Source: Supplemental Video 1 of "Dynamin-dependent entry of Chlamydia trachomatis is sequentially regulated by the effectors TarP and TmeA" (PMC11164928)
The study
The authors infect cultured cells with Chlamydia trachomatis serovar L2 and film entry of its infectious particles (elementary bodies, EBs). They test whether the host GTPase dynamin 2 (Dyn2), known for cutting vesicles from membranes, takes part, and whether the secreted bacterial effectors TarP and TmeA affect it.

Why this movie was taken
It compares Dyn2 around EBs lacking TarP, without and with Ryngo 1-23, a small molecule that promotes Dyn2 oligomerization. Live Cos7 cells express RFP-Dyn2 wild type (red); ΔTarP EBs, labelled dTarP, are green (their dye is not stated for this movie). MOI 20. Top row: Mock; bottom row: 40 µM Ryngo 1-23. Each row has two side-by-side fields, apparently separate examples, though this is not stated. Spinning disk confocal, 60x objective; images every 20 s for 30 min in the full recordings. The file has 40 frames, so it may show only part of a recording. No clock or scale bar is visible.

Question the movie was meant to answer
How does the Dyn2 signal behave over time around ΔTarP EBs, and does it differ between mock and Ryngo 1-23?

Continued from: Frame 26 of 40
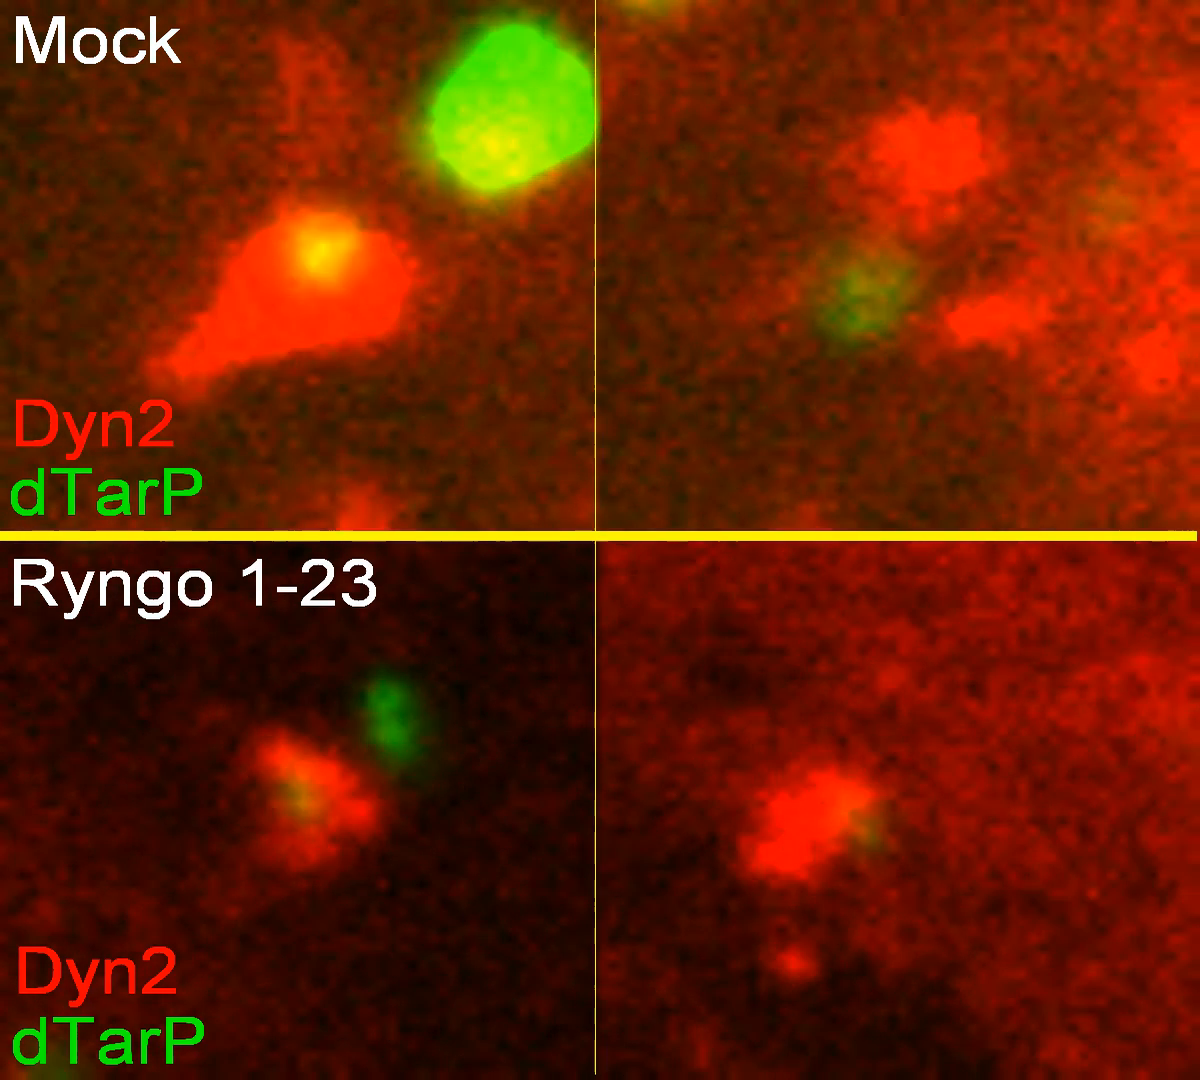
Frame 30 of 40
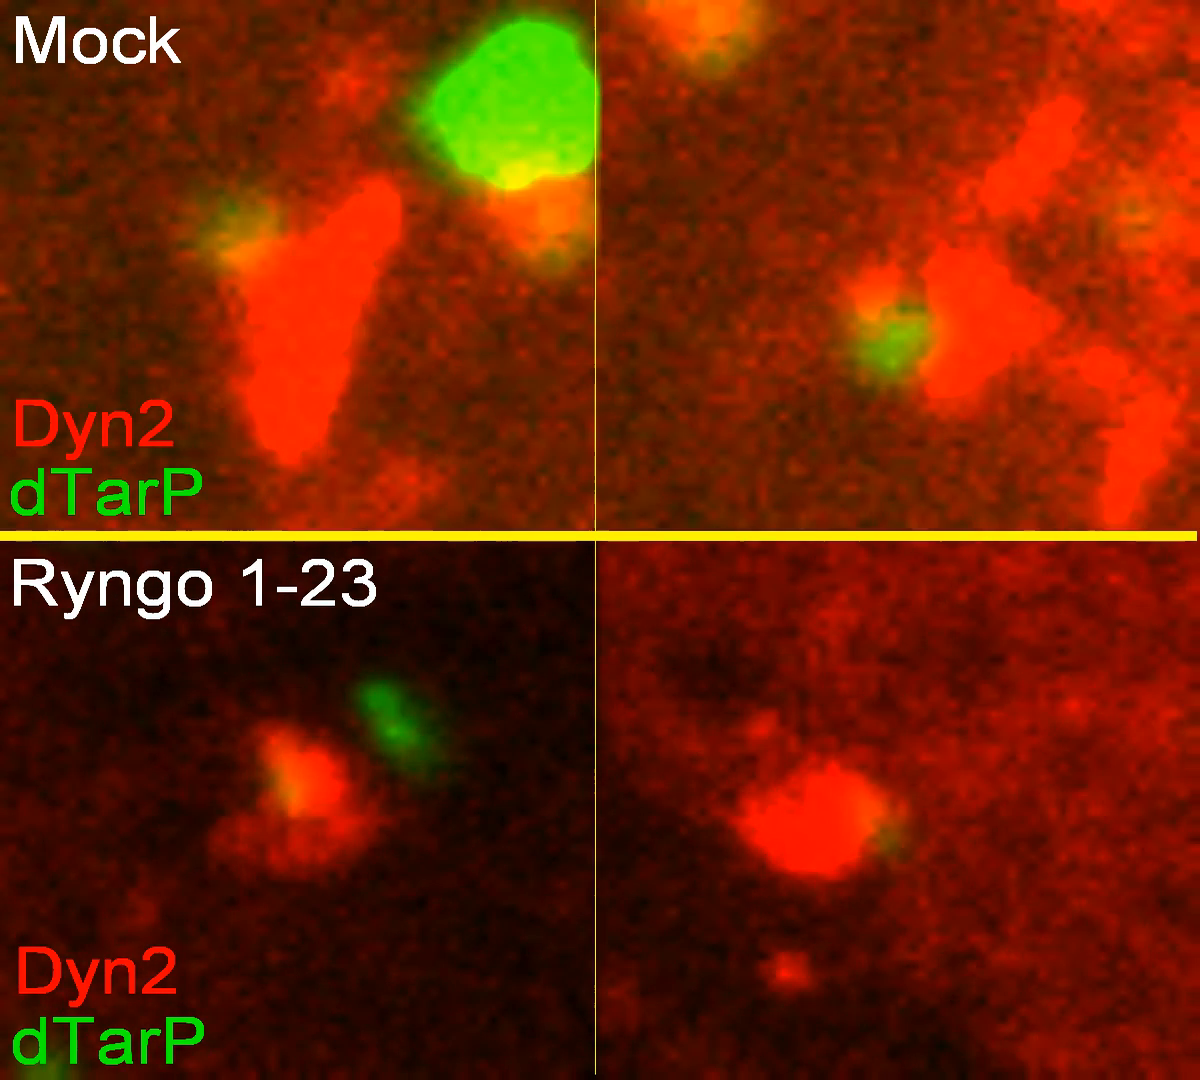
Untreated Dyn2 keeps rebuilding around EBs without settling, whereas under Ryngo 1-23 it stays in place. In one mock view, the mass around the small EB withdraws its arm, then stretches along a new axis into a rod and thickens into a wedge. Within three frames the EB's peak drops to roughly a quarter while the clump beside it stays bright, and it remains as a faint, broad spot at the wedge's edge. It has probably left the focal plane; whether inward is unknown. Dyn2 probably follows a moving membrane fold or actin structure more than a collar fixed to the EB. In the last frame, another faint EB comes into view under the clump with Dyn2 over it. In the other view, the small patch grows in every frame until it abuts the longer-tracked EB, while a second forms on the opposite flank. Nearby EB-free patches also elongate, so wider membrane activity could contribute.

Under Ryngo 1-23, one assembly tightens slightly over its EB, then gains a dim fringe and regains its size; the other rounds up and enlarges beside its EB. The first EB's signal flickers and then ends lower. The adjacent EB still gains no Dyn2. Drug-stabilized oligomers could explain this persistence, but two EBs cannot exclude differences in expression or attachment, and no scission is visible.

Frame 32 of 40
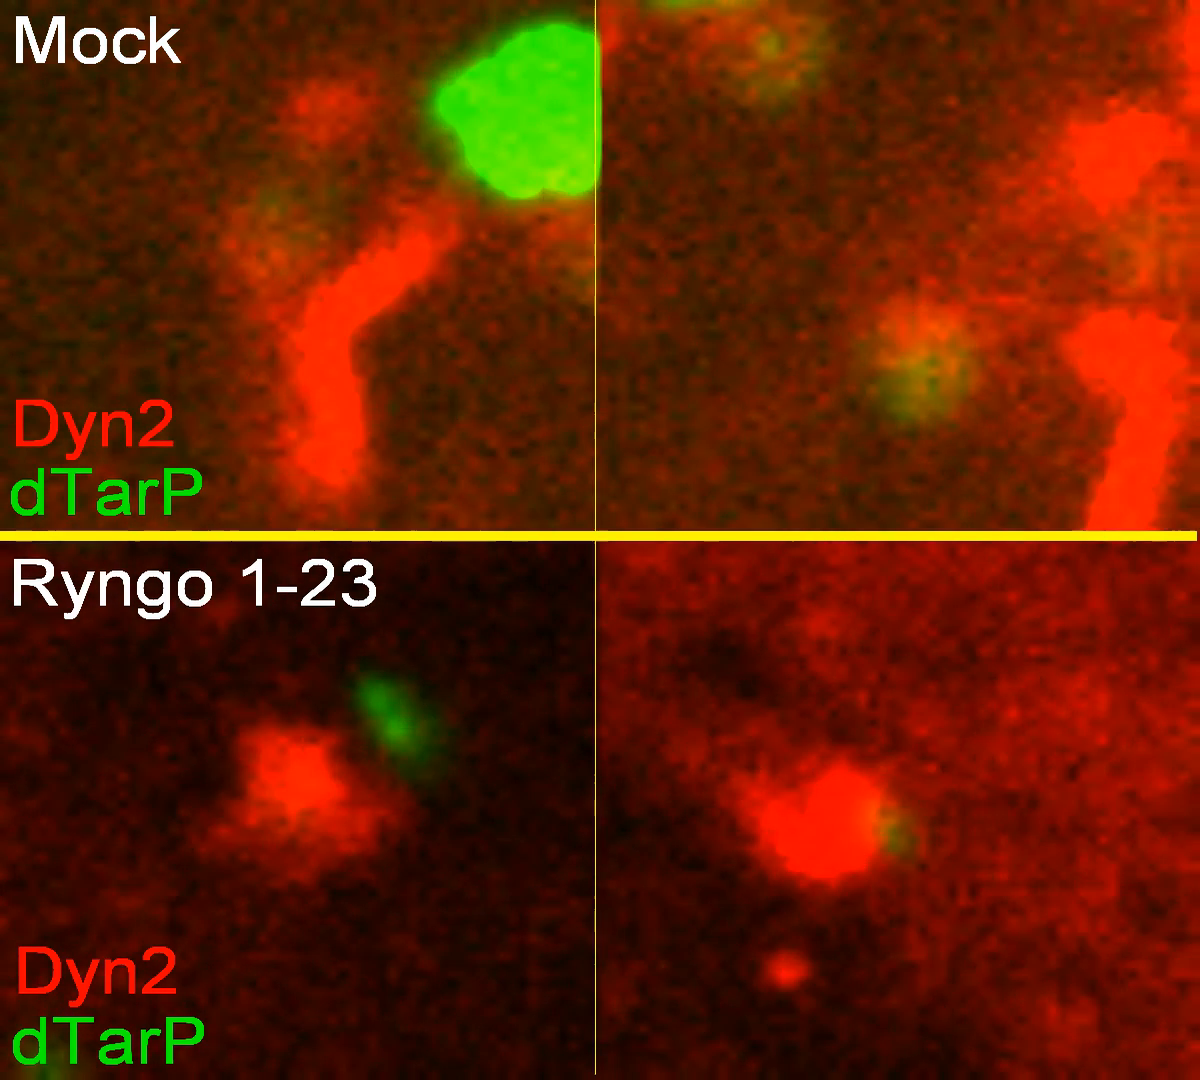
Under Ryngo 1-23, Dyn2 holds its ground as one EB disappears from it. That EB's signal, already declining, falls to about an eighth of its original peak within a single frame, while its neighbour is unchanged and the Dyn2 assembly persists with its fringe. Loss of focus across the field and masking by Dyn2 are therefore unlikely. The EB may have moved deeper or been taken up; loss of EB signal serves as an entry readout elsewhere (PMC12203932), but this field has no inside-outside stain, so entry is suggested, not shown. The second assembly remains against its EB.

Untreated Dyn2 instead gathers and drops away abruptly. In one mock view, the two flanking patches first merge into one bright mass overlapping the EB, then collapse within 20 s to a faint residue. The EB blurs too, so focus contributes, but nearby EB-free Dyn2 stays bright, which suggests real local disassembly. In the other, the wedge thins into a rod, then kinks, pulling clear of the fading EB, while the Dyn2 that had covered the newly seen EB below the clump fades within one frame. This bending fits a remodelling membrane fold or tubule better than a collar. In a companion recording of ΔTarP infection, actin forms similar bending rods, many away from EBs.

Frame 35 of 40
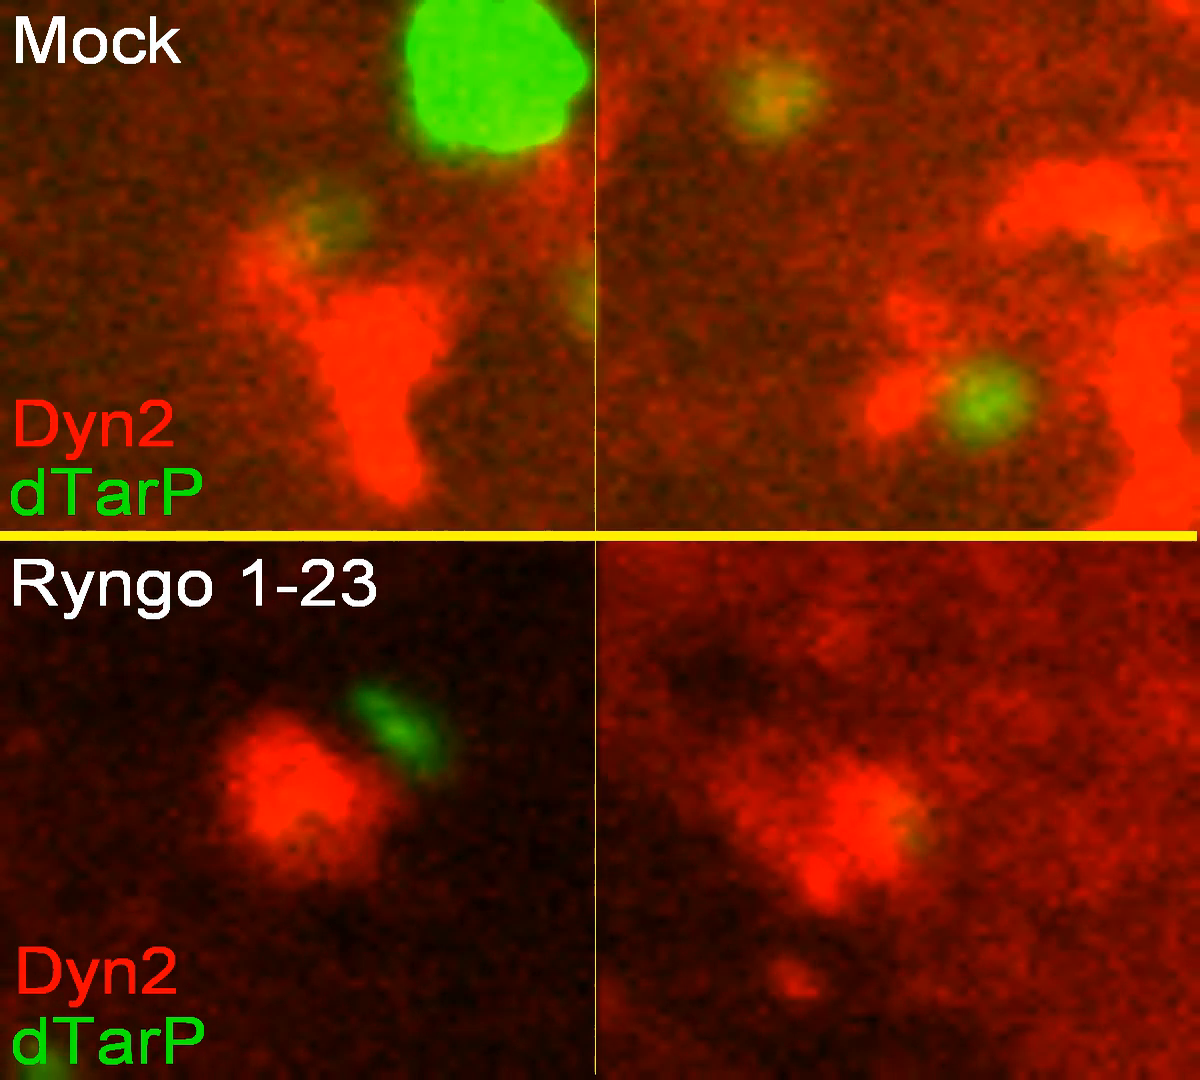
Untreated Dyn2 returns to both EBs, so its recent loss was another pause in a cycle, not a final departure. In one mock view, a small focus appears over the EB, strengthens on its flank, then spreads outward beside a weaker patch. The EB sharpens, so refocusing contributes, but a nearby EB-free Dyn2 patch first shrinks as this focus forms, favouring local reassembly. In the other, the kinked rod draws its arm back from the clump, then abruptly thickens into a wedge in the last frame, with a fringe reaching the small EB again. Renewed actin-driven membrane folding, perhaps through TmeA, could explain this.

Under Ryngo 1-23, Dyn2 stays at its sites and spreads. One assembly broadens toward the adjacent EB, which still has no patch of its own; the EB it had surrounded does not reappear, while its neighbour stays bright, so the loss is not a momentary focus change. The other assembly enlarges as its bright core loosens and dims beside its faint EB. Dyn2 is thus redistributing over a wider area, not leaving; a nearby EB-free spot also dims, so focus may contribute.

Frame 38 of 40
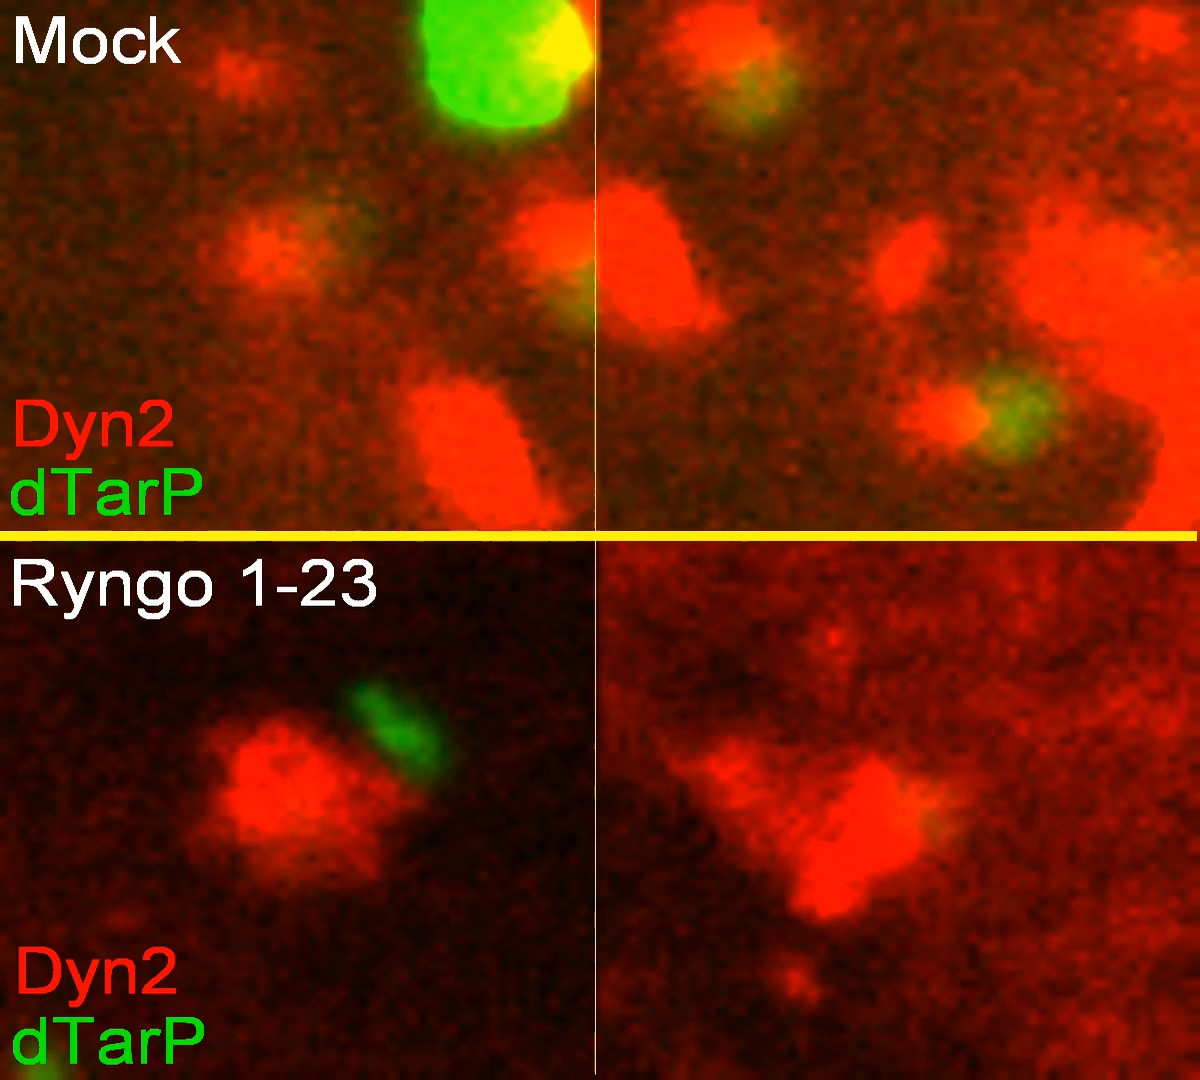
Untreated Dyn2 splits into a mobile mass and smaller foci near EBs. The wedge retracts from the small EB and compacts into an ellipse as it moves away, while its fringe condenses into a focus on the fading EB's flank. A second patch strengthens just below the clump, first separated from the EB that had briefly carried Dyn2 there, then expands until it meets that EB's flank. Expansion of a nearby membrane or actin structure is therefore as plausible as recruitment by the EB itself. The ellipse, this EB and its patch appear in both mock views and count once. Dyn2 also rebuilds against the longer-tracked EB, but EB-free patches strengthen too, so a wider burst of membrane or actin activity could contribute.

Under Ryngo 1-23, both assemblies stay put and keep enlarging while their brightness dips and recovers; a nearby EB-free spot flickers too, so focus contributes to the flicker. Oligomer stabilization could anchor Dyn2 while new subunits are added at the margins. The adjacent EB keeps its signal and gains only contact with the spreading fringe, whereas the EB lost from the Dyn2 patch has not returned. No scission is visible.

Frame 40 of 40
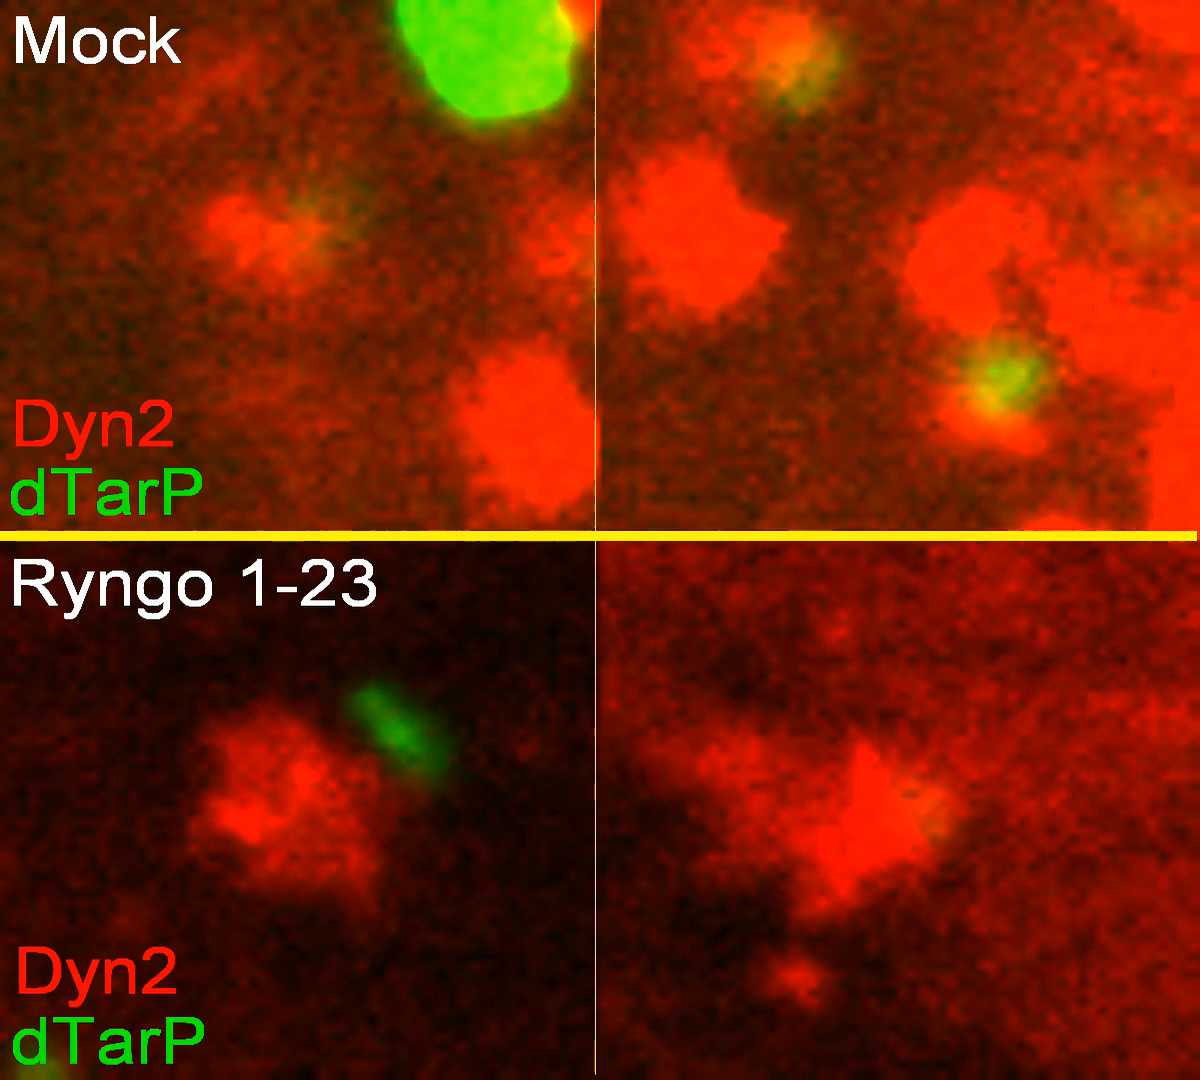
At the end, untreated Dyn2 is still shifting between EBs and EB-free assemblies. The mobile ellipse swells and rounds up. The patch that had reached the EB below the clump thins as that EB moves away from the ellipse, but some Dyn2 stays over it. At the longer-tracked EB, Dyn2 swings from flank to underside and partly overlaps it, while an EB-free patch nearby expands into a large curved mass. The clump loses most of its Dyn2 overlap. Actin-driven remodelling of shared membrane folds is a plausible cause, with TmeA contributing.

Under Ryngo 1-23, both assemblies remain anchored and near their largest extent, though one dims into uneven clusters and the other's side lobe diffuses. One covers about nine times the area it had when first clearly formed, and the other has expanded about as much. The EB lost from the first assembly is still undetectable, while the adjacent EB keeps its signal and gains no patch of its own.

So Dyn2 can gather at EBs without TarP, but in untreated cells repeatedly and not in one clean recruit-and-release event. With the drug it accumulates at fixed sites without leaving, and one EB loses its signal there. Few EBs and unequal expression limit that comparison, and neither scission nor completed entry is shown.

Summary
Chlamydial EBs inject effectors that reshape host actin and membrane. Dyn2 assembles on curved membrane and disassembles as it hydrolyses GTP. These EBs lack TarP, so TmeA probably drives any actin response. Times assume 20 s per frame. The two mock fields are overlapping views of one region.

At the start, no EB has a distinct Dyn2 assembly. By frame 16 (5 min), untreated Dyn2 flanks one EB, partly from a drifting remnant, and covers another. It then cycles: at the covered EB it breaks up by frame 20, regrows by 23, detaches by 26 (8 min), rebuilds by 30, covers the EB at 31, collapses by 32 (10 min) and returns by 35. Beside the clump, it forms a large mass that becomes a kinked rod (frame 32), then a mobile ellipse that leaves the EB.

Under Ryngo 1-23, Dyn2 gathers at two EBs from frame 17 (5 min) and accumulates almost continuously, one patch growing about ninefold in area between frames 19 and 40 (6 to 13 min) and the other by a similar factor. At one site the EB's own signal declines from frame 23, vanishes at frame 32 and does not return, while the adjacent EB is unchanged. This resembles uptake or movement deeper, but no frame shows scission or proves entry.

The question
The movie answers partly. It shows clearly that Dyn2 can gather at ΔTarP EBs without the drug (frame 16), but the association is repeated and often off-centre, with losses around frames 20, 26 and 32. A review reports that Dyn2 recruitment to EBs is TarP-dependent (PMC12203932), so these broad assemblies may not equal the recruitment TarP drives. Under Ryngo 1-23, Dyn2 stays at both sites from frame 17 to 40 and keeps spreading, despite brief dimming. The visible difference is sustained, anchored growth against repeated gain and loss. Whether Dyn2 comes later with the drug cannot be judged: both treated patches start in the same frame, so the clips may be aligned to that event. From EB arrival, Dyn2 came after about 4 min in the treated fields and within about 2 min at two mock EBs. None of this proves a drug effect: two treated EBs, one mock region, unequal Dyn2 expression, EB-free patches and focus changes limit the comparison. Without wild-type EBs, the movie cannot show what TarP normally contributes.

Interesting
1. Under Ryngo 1-23, two neighbouring EB signals have opposite fates: one gathers Dyn2 and loses its signal (frames 17-32), the other gains no patch of its own and stays bright to frame 40. The contrast is clear, the cause unknown; effector delivery or attachment may differ. Inside/outside staining and an effector-translocation reporter would test whether the lost EB entered. In mock, the small EB by the clump also dims sharply (frames 25-28), but a blurred spot remains.

2. Untreated Dyn2 forms assemblies much larger than an EB, which bend, move and separate from it (frames 26, 32, 40). I am confident of the movement, not the identity. In a companion recording of ΔTarP infection, actin makes similar bending rods, many away from EBs, and TmeA-associated actin without TarP is described as mini-ruffles and blooms (PMC12203932). Dyn2 on such ruffles is the best guess; tubules, macropinosomes or overexpression clusters remain possible. Dual actin and Dyn2 imaging, fluid-phase dextran, uninfected controls and endogenously tagged Dyn2 would separate these.

3. Treated assemblies stay anchored while growing far beyond the size of an EB (frames 19-40). The adjacent EB's steady signal argues that focus does not create this growth in that field. Drug-stabilized oligomers that keep adding subunits but release few is a tentative reading. FRAP at EBs with and without drug, plus z-stacks, would test it.

